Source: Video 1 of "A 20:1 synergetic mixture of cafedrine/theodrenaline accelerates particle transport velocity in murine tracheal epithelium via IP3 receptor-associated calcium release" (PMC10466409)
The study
The authors open freshly dissected tracheae from male C57BL6J mice, add small polymer beads to the bath, and measure how fast the beads travel over the epithelium as a stand-in for mucociliary clearance. They test the blood-pressure drug mixture cafedrine/theodrenaline, each component alone, and various inhibitors.

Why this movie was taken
It is the resting condition, without cafedrine or theodrenaline. It is raw bright-field footage, one panel, no fluorescent marker, 20x water-immersion lens, HEPES buffer at 30°C, focused between two cartilages. The beads (Dynabeads, 2.8-4.5 µm) appear dark before processing. Each recorded sequence was 200 images over 16.726 s, about 84 ms apart. No scale bar is visible. The printed clock reads +0:05:27.753 in the first frame and +0:00:16.720 in the last, so it does not run continuously; the file may join sequences or restart, and many frames are repeats.

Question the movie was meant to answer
How, if at all, do beads move over the tracheal epithelium at rest, and in what directions?

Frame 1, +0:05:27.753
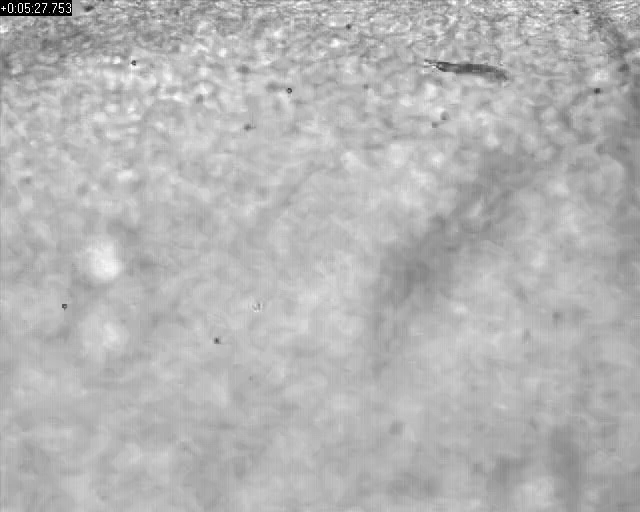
The mouse trachea is lined by ciliated cells interspersed with secretory cells, mostly club cells in this species, with basal cells beneath. Each ciliated cell carries many motile cilia, whose dynein motors burn ATP to bend them in a fast effective stroke and a slower recovery stroke. Because planar polarity aligns neighbouring cells, their combined strokes normally drive fluid and mucus toward the larynx, and signals such as calcium and cAMP can change how fast they beat. In the same kind of submerged mouse preparation, beads are carried cranially without a continuous mucus layer (PMC2654158), and the caption of this video calls its motion orally directed. The experiment asks whether cafedrine/theodrenaline, probably acting through adrenergic or cAMP signalling, speeds this transport; this movie supplies the untreated reference.

The opened epithelium appears here as a mottled sheet, brighter and more finely textured along one edge, but neither individual cilia nor cell types can be told apart. Small, dark, bead-sized particles lie scattered and mostly single over it, so they can act as separate tracers of flow above the surface. A much larger elongated dark body is probably a mucus strand, shed material or clumped particles. A single frame cannot show whether the cilia are beating or which particles are carried rather than stuck, and the larynx end is not marked in the image.

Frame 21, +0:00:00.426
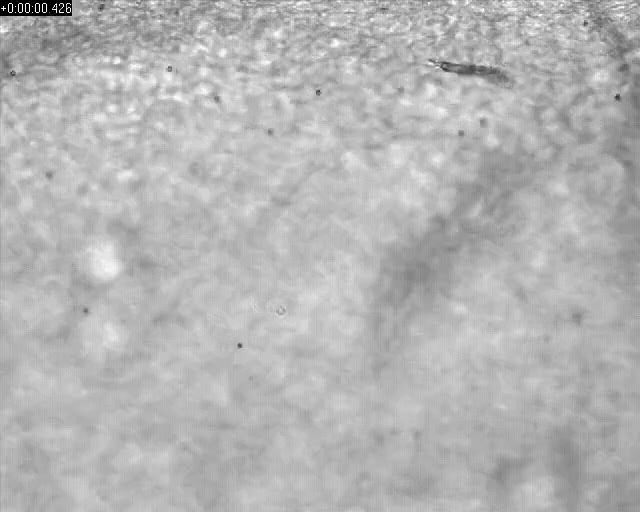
The epithelium is probably moving the overlying fluid at rest: many beads travel steadily the same way while the tissue beneath stays put, so the specimen is not simply drifting. Coordinated ciliary strokes would explain this, each adding a small push. In the same kind of preparation resting cilia beat about nine times a second (PMC2654158), close to one stroke per recorded image, too fast to resolve here, so the beads show only the net flow. A slow bath current could also carry beads together, and this interval alone does not exclude it.

The beads keep advancing smoothly across the clock reset, so about 0.42 s passed. Judged by their own size, most moved several diameters, very roughly 30-65 µm/s, with mid-field beads at the slow end, near 30. Neighbours differ in speed and their paths tilt slightly, perhaps from differing heights above the cilia or local differences in beating. The elongated body barely shifts, so it is probably caught on the surface while fluid passes it. The image marks no larynx; if the caption's orally directed motion applies, the beads are heading toward it.

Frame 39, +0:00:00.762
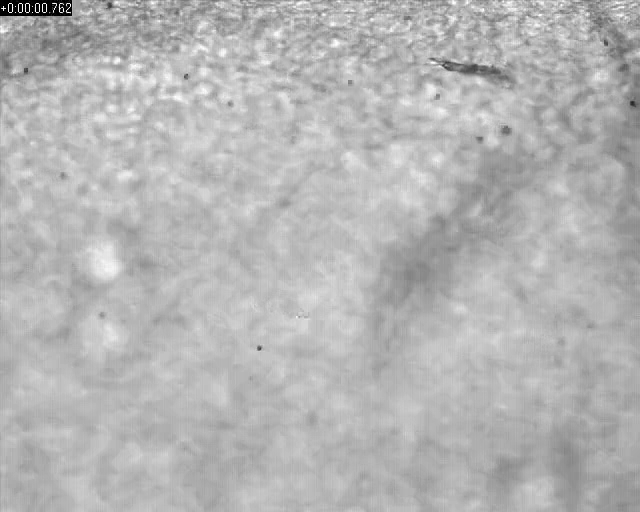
The epithelium keeps the fluid above it moving at rest, but unevenly. Over 0.34 s, every bead that can be followed continues the same general way, advancing at each new image without a visible pause or reversal, while the tissue stays put. The fastest, passing near the elongated body, covers nearly three times the distance of the slowest, widening the rough range to 25-80 µm/s. Most paths slant mildly, but one bead veers toward the finely textured edge and another, farther along that edge, away from it.

Such variation would fit ciliated cells driving the fluid in patches that differ in ciliary density, beat or alignment. It makes one uniform bath current a weaker explanation, though beads at different heights in a sheared current would also differ in speed; several gain or lose contrast, perhaps by changing height. The elongated body stays in place, which supports its being caught, and it may deflect flow locally.

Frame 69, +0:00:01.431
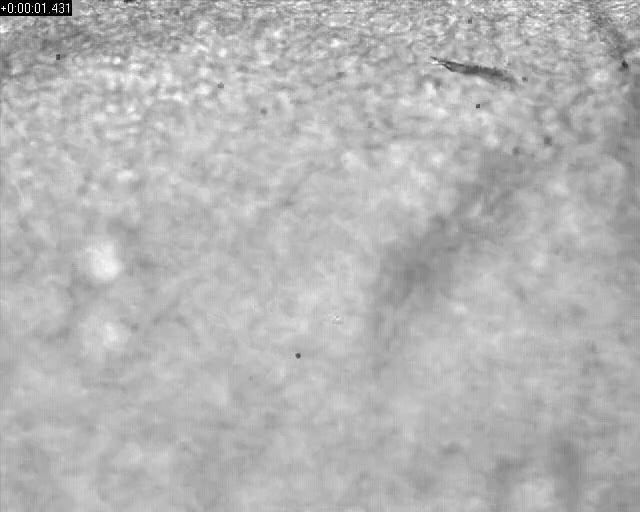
The epithelium at rest keeps up the same one-way transport for another 0.67 s, so this looks like sustained flow rather than a brief surge. Most trackable beads advance along nearly parallel, slightly slanted paths at about 35-50 µm/s, judged by bead size, and none reverses its overall course.

The local exceptions are more telling. The fast bead coming alongside the elongated body falls from about 60 to 35 µm/s and recovers only slightly, its path flattening for a moment but still heading away from the finely textured edge; a bead just beyond it moves evenly at about 45. Leaving a stretch of strong ciliary drive for a weaker one, or drag near the body, would do this; a uniform bath current alone would not, although a change in height could alter speed. Two persistent departures, one bead toward the textured edge and one turning away from it, also suggest local steering.

The body creeps very little, so it remains largely held at the surface.

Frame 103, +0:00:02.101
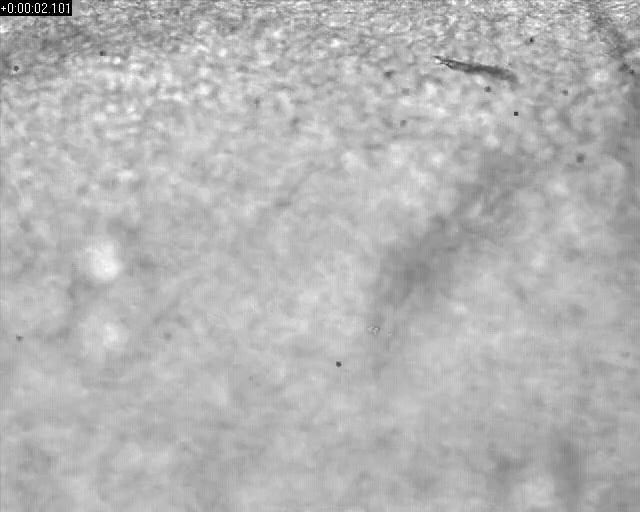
The resting epithelium keeps carrying beads the same way for another 0.67 s, with fresh beads arriving from upstream, so transport continues without a detectable stop. Most tracked beads advance at very roughly 35-50 µm/s by bead size.

Local differences persist. A bead curves toward the elongated body, passes alongside at about 30 µm/s and turns away. The bead before it, running farther out, only flattened its path, so the deflection is strongest close to the body. The held body bending the flow would explain this, although a patch of differently angled cilia could do the same. The fastest bead, near the finely textured edge, reaches about 70 µm/s and keeps turning away from that edge, while another farther upstream drifts gently toward it.

One bead near the dark band at the downstream side creeps at only about 10 µm/s. It may be dragging on mucus or sitting close to weakly beating cells, so not every tracer reports free flow. The body again shifts only slightly.

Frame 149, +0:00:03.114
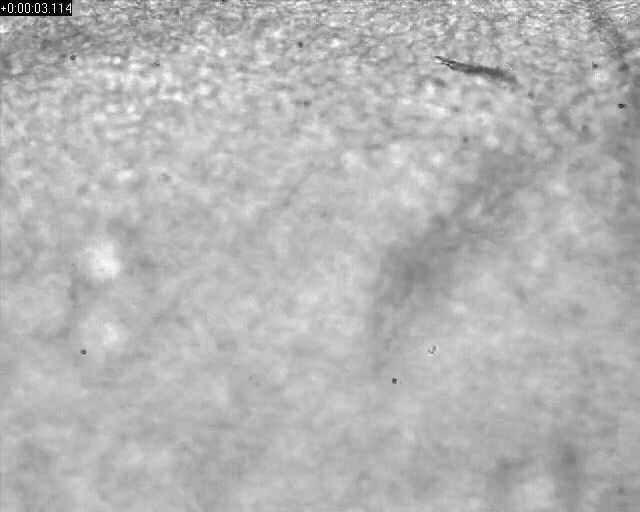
The resting epithelium sustains one-way transport for another second, with no visible pause or reversal. Well away from the elongated body, two widely separated beads advance by nearly equal steps along almost parallel paths, at roughly 40-45 µm/s by bead size. That steadiness probably reflects many ciliary strokes averaged by the fluid. A small irregular refractile particle, perhaps debris or shed material, travels beside one of them at a similar pace, so the surface flow carries more than beads.

The paths bend most just downstream of the body, which hardly moves. There, one bead starts out away from the finely textured edge, then curves toward it, averaging about 30 µm/s; the bead ahead drifts slightly toward the edge, then turns away and travels faster, losing contrast as if changing height. Their shared toward-edge drift fits flow closing behind a fixed obstacle, though differently angled cilia could steer them similarly. The steady paths elsewhere still cannot exclude a contribution from bath current.

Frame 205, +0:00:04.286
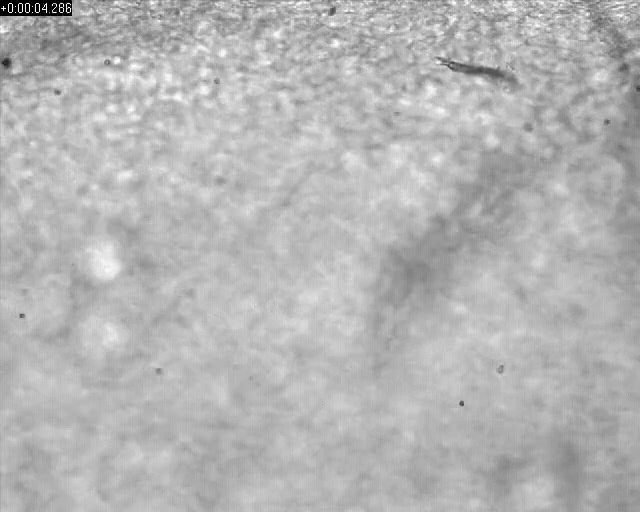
The resting epithelium keeps clearing particles in the same direction for another 1.17 s, without a visible stop or reversal, and new material keeps arriving, including a dark particle larger than a single bead, perhaps a clump. In mid-field, beads and the refractile particle advance almost in parallel at about 40-50 µm/s by bead size. New beads crossing the upstream mid-field go faster than one that crossed nearby in the first second, about 45 against 35, so the broad flow is quickening gently.

Contrasts are sharper near the finely textured edge. One bead there drops from about 45 to about 3 µm/s within a second, almost stopping, probably held by mucus or by slow fluid close to the cells. Another creeps along at about 30, then bends toward the edge and surges to 75-90 over the stretch just upstream of the held body, where the fastest bead of the first second also quickened. Two particles quickening over the same tissue suggest a lasting patch of strong ciliary drive.

On the downstream side several beads manage only about 30 µm/s, and one leaving the held body slows from about 65 to 33 there, so a slow region, perhaps weaker drive or a different surface depth, is likely.

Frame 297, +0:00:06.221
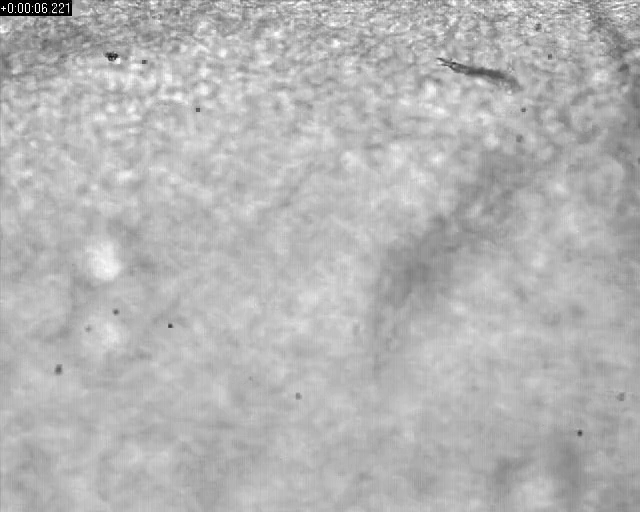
The resting epithelium keeps clearing material the same way, but one particle shows that surface attachment matters too. The stalled bead near the finely textured edge creeps at only about 5 µm/s for the first second or so, then accelerates past 35 µm/s as the large particle approaches from upstream. The gap between them shrinks and briefly holds steady, then begins to open as the bead pulls ahead. Mucus or weakly driven fluid close to the cells probably held the bead. The fluid pushed ahead of the larger particle, or a shared mucus strand, may then have freed it, although it could have lifted into faster flow by itself.

The large particle now shows a lobed outline, supporting a clump of beads, and travels at about 35-40 µm/s. Mid-field beads meanwhile quicken from about 42 to about 49 µm/s on average, with newcomers at 53-56, so the broad flow is still rising. That rise is far too small and smooth to explain the bead's sudden release, which was local. The elongated body remains nearly fixed.

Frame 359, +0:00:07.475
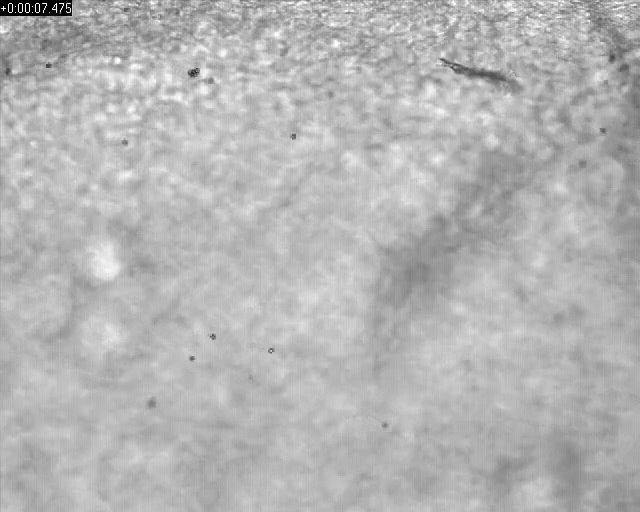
The resting epithelium maintains one-way clearance, and the clump and the bead ahead of it now suggest that speed depends on location over the tissue. The bead first outruns the clump at roughly 65 µm/s, then slows to about 20-30. The clump next crosses much the same stretch, surges from about 35 to 75 µm/s, and slows in turn. It also changes orientation, apparently tumbling in the flow. Two particles speeding up and slowing down over the same place points to a fixed patch of stronger drive followed by weaker drive, probably differences in ciliation, beat or surface height, and makes pushing or a mucus tether less likely.

Farther from the textured edge, three neighbouring beads nearly keep formation at about 55-60 µm/s, clearly faster than the 35-40 of beads crossing the same stretch in the first two seconds. Because beads equally sharp in focus differ this way, height is unlikely to be the whole reason. Either many cells have quickened their beating together or a bath current has grown; the beads alone do not say which. New beads keep arriving, and the elongated body stays held.

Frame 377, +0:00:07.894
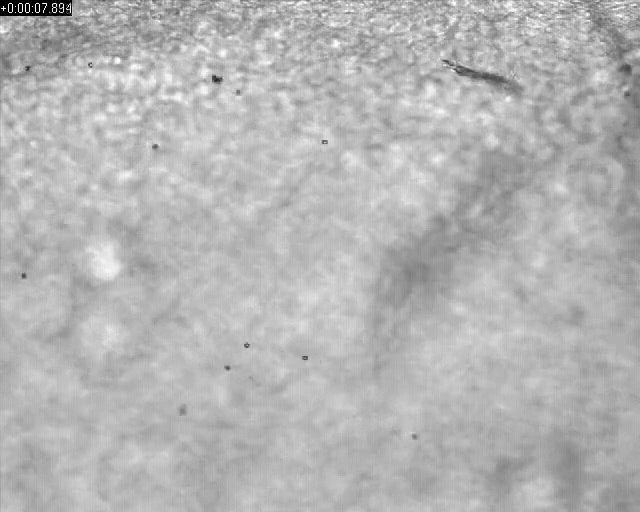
The resting epithelium keeps carrying particles the same way, and the liveliest flow remains along the finely textured edge. The bead ahead of the clump moves fastest at the start, about 75-80 µm/s, then slows to roughly 40. The clump travels at only 30-40 µm/s until it reaches nearly the same place, where it jumps forward as the bead slows, closing the gap. This supports a fixed patch of stronger ciliary drive, although the clump's apparent tumbling may exaggerate its jump.

Farther upstream, another bead surges briefly to around 100 µm/s, then falls to about 45 as its contrast changes. It may have passed a strong patch, or changed height in the flow. The bead behind it keeps near 30 µm/s, so the whole epithelium did not quicken together.

Away from this edge, the three-bead formation and a newly arrived bead hold about 50-55 µm/s. The elongated body creeps only slightly downstream, so it is loosely rather than rigidly held.

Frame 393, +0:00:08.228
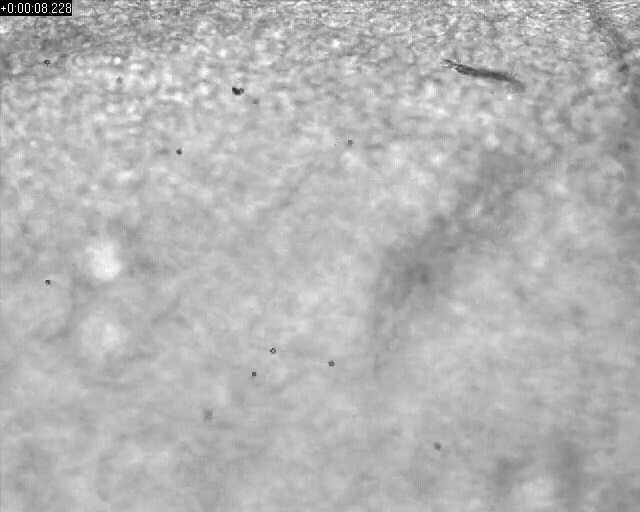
The resting epithelium still clears particles one way, and the sharpest local steering is along the finely textured edge. Two beads there, one following the other, now take diverging paths. The leader veers away from the edge, quickens from about 50 to 80 µm/s and then straightens, losing contrast; the follower drifts toward the edge and slows from about 50 to 35. Cilia in neighbouring patches probably push at different angles or strengths, although the leader's fading suggests that a change in height contributes.

The clump now holds a steady 45-50 µm/s, with no new surge, while the bead ahead advances unevenly at about 35-40, so the gap narrows further. Their unequal pace over nearby tissue fits either local drive or different heights in the flow.

Farther from the edge, the three-bead formation and widely scattered neighbours all keep about 45-55 µm/s on nearly parallel paths, so broad transport is unchanged. That uniformity could reflect averaging of many cilia, or some bath current. The elongated body remains held.

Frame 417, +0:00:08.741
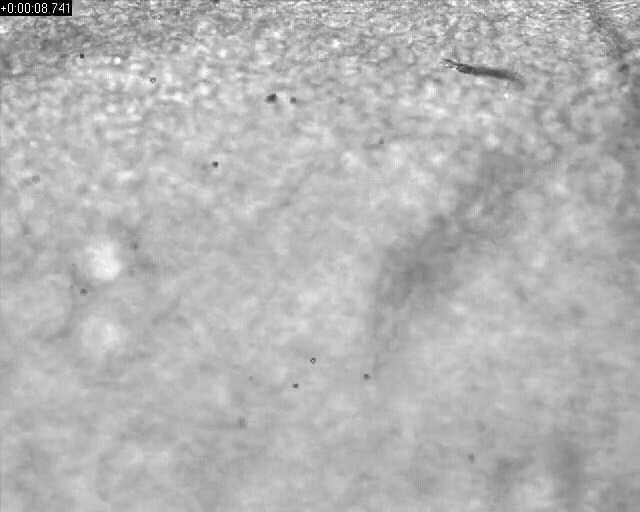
The resting epithelium keeps carrying everything the same way, and the clump and the bead ahead of it again point to a fixed patch of stronger drive. The bead leaps first, briefly near 90 µm/s, then falls to about 30, reopening the gap. The clump holds about 35-40 µm/s until it reaches nearly the same spot, then jumps at about 70, although it turns as it does so, which may exaggerate the jump.

The two beads close to the finely textured edge trade pace: the leader slows from about 55 to 30 µm/s while its contrast varies, and the follower quickens from about 35 to 50. Local drive, height above the cells, or both could explain this, but not a tissue-wide change in beating.

Farther out, flow stays near 45-55 µm/s, with the foremost of the three-bead formation slightly slower near the dark band. The elongated body tilts a little while its frayed upstream end stays put, so that end is probably its attachment.

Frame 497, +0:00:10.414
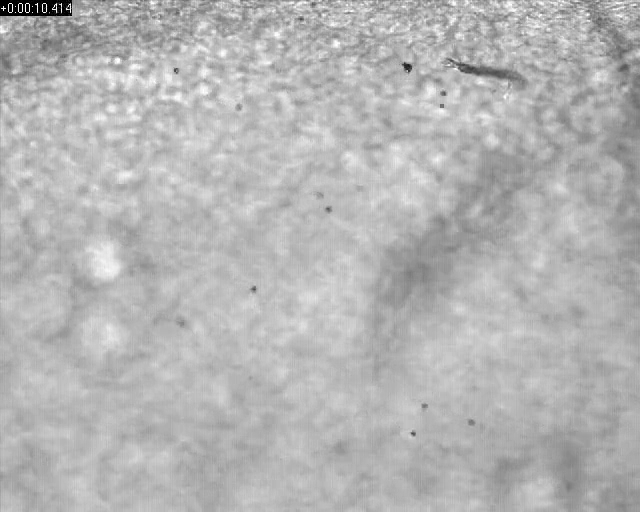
The resting epithelium still carries everything one way, but transport near the textured edge is strikingly uneven. A faint bead ahead of the clump creeps at about 10-15 µm/s while the faster bead behind overtakes it. Then, within little more than half a second, the clump reaches roughly 110 µm/s by bead size and both beads about 90-100, all inside the stretch just upstream of the held body. Beads crossing that stretch in the first second and again near 4 s quickened too, so a lasting, fairly wide zone of strong ciliary drive is likely; fluid coupling to the clump or shared mucus could add to it. Mid-field beads meanwhile ease from about 53 to 47 µm/s and slant slightly more away from the edge, so a tissue-wide rise in beating does not explain the surge.

Just upstream of the held body, the clump swings toward the edge and slows to about 40 µm/s, while the two beads turn away at about 80. Flow dividing around the body would explain this, as would differently angled cilia.

A pale strand is now clearer beneath the body's downstream end, so mucus may tether it there too; the frayed end need not be its only attachment.

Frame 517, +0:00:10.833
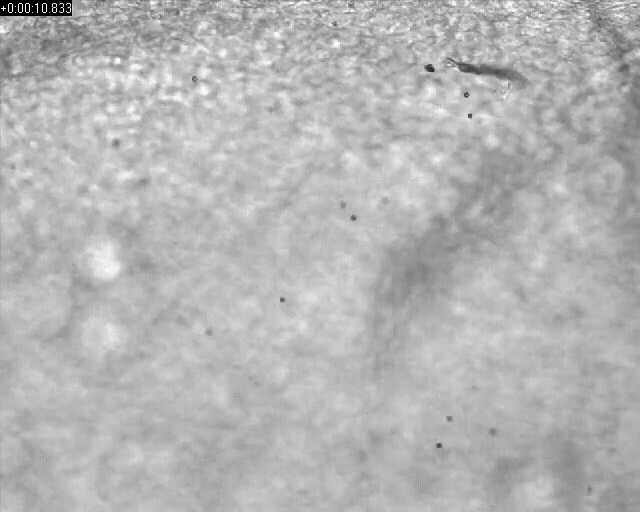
The resting epithelium's strong edge-side surge has passed. The clump now advances evenly at about 40 µm/s by bead size, and the two beads beside it start near 40-50 rather than 80. Mid-field beads average about 45, little below the last two seconds, so the surge was local or due to particle position, not a rise and fall in beating across the tissue; the broad flow is instead easing slowly from its peak of about 55 near 8 s.

The two beads separate as they draw level with the held body. The nearer one runs straight alongside it, slowing to about 30 µm/s and briefly showing a bright centre, probably from a change in height. The farther one keeps near 50 and slants away, much as mid-field beads do. Drag near the body, or weaker ciliary drive beneath it, would explain the slowing.

Because the outer bead's slant matches the general flow and the clump still heads for the body's frayed end, the earlier idea of flow dividing around the body is weaker. The body stays held.

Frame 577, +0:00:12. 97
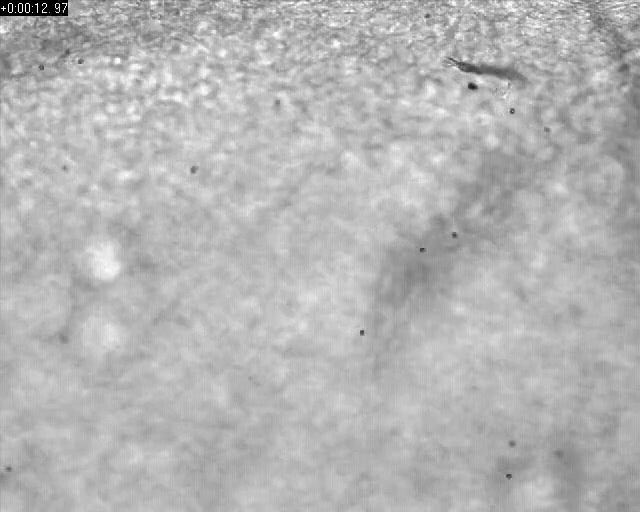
The resting epithelium keeps clearing particles one way. The clump does not catch on the held body's frayed end: it passes on the side away from the textured edge, on nearly the mid-field slant, slowing from about 40 to 20 µm/s without a surge. The single bead ahead also drops to about 25 µm/s beside the body, then recovers to about 30, while the outer bead keeps about 45. This contrast supports drag or weaker ciliary drive confined to the body's side. Both beads then bend to run nearly parallel to the edge, as earlier beads did, so flow closing behind the body, or a fixed patch of differently angled cilia, regains some support.

Farther out, the whole flow is weakening. Mid-field beads now average about 40 µm/s, against about 55 near 8 s, and their paths slant some 23 degrees away from the edge's line rather than 15. Beads reaching the dark band lose about a quarter of their speed, but beads well upstream slow too, by about a tenth. One stays equally sharp throughout, so changing height cannot be the whole cause. Weaker beating would slow beads without turning them, so a changing bath current probably contributes.

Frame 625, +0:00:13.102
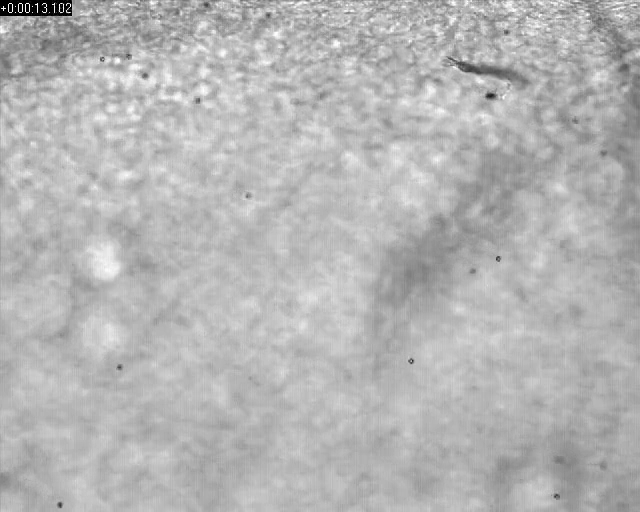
The resting epithelium carries material the same way for another second, while the clump loses more pace than the flow around it. By bead size, it creeps evenly at about 15 µm/s toward the pale strand beneath the body's downstream end. A bead on the body's other side, nearer the textured edge, passes at roughly 65 µm/s. The clump's extra slowing is therefore local: weaker ciliary drive, drag close to the body or contact with mucus would each explain it. Capture is possible, but the clump has not stopped.

The bead that left the body ahead of it drifts toward the edge, then turns away and quickens from about 30 to 60 µm/s while fading. Earlier beads did much the same here, so a lasting local flow pattern is likely, with a change in height contributing.

Mid-field beads have slowed further, to about 32-43 µm/s, so the broad decline continues while fast flow persists near the edge. At the dark band, the fading follower gains slightly on the sharpening leader, which also fits different heights in sheared flow.

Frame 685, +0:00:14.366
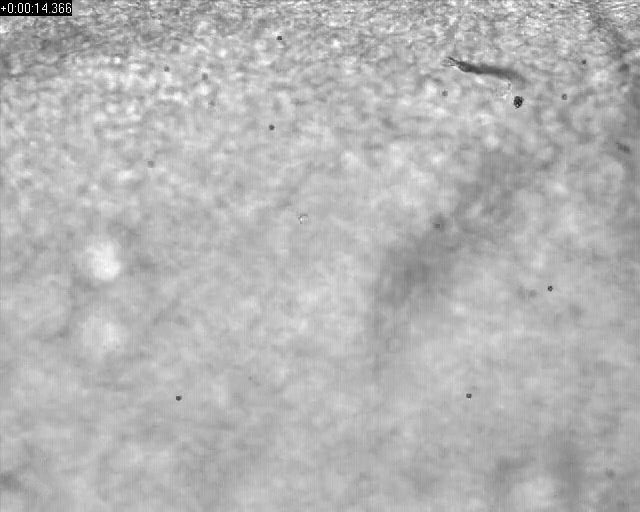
The resting epithelium keeps clearing particles one way, and the clump passes the pale strand without being captured. Its pace rises from about 15 to 20 µm/s by bead size as it draws level, then returns to about 15 just beyond. As it turns, the clump shows several rounded units, strengthening the case for aggregated beads. A faint single bead just past the body also creeps at first, at about 10-15 µm/s, then sharpens and speeds up to about 55. So slow transport close behind the body is not peculiar to the clump: both probably sit low, touch mucus or lie over weakly beating cells, and a soft tether cannot be excluded.

Upstream of the body, another bead fades into view and reaches about 75 µm/s before slowing to about 45. It does so in the same stretch where the clump and earlier beads surged, which strengthens the idea of a lasting zone of strong drive. Mid-field beads slow further, to about 26-37 µm/s, so this burst is again local. At the dark margin, the bead that left the body earlier slows from about 35 to 28 µm/s, repeating the slowing seen on that side. The body stays held.

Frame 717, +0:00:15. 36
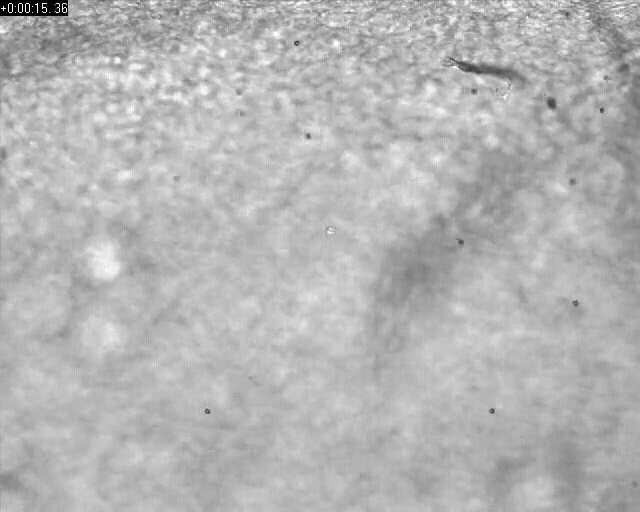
The resting epithelium keeps up one-way clearance, and the slow clump is picked up again once it leaves the pale strand behind. By bead size, it first creeps at about 18 µm/s, quickens to about 27 and then 45, and in the last step reaches roughly 75-85 µm/s, turning slightly away from the textured edge and losing its sharp lobed outline. Rising into faster fluid would explain both changes. A mucus contact stretching and giving way, or stronger ciliary drive here, would also fit, and tumbling may exaggerate the last step. The single bead ahead sped up over much the same stretch a second earlier, which favours the place or the height rather than a tether.

That bead now does the reverse, slowing from about 55 to 30 µm/s. Another bead, approaching the strand on the body's outer side, slows from about 36 to 22 µm/s, repeating the slowing seen there before. Mid-field particles have dropped to about 26-33 µm/s on paths slanting nearly 30 degrees, so the broad flow is still weakening as the clump accelerates. The body stays held.

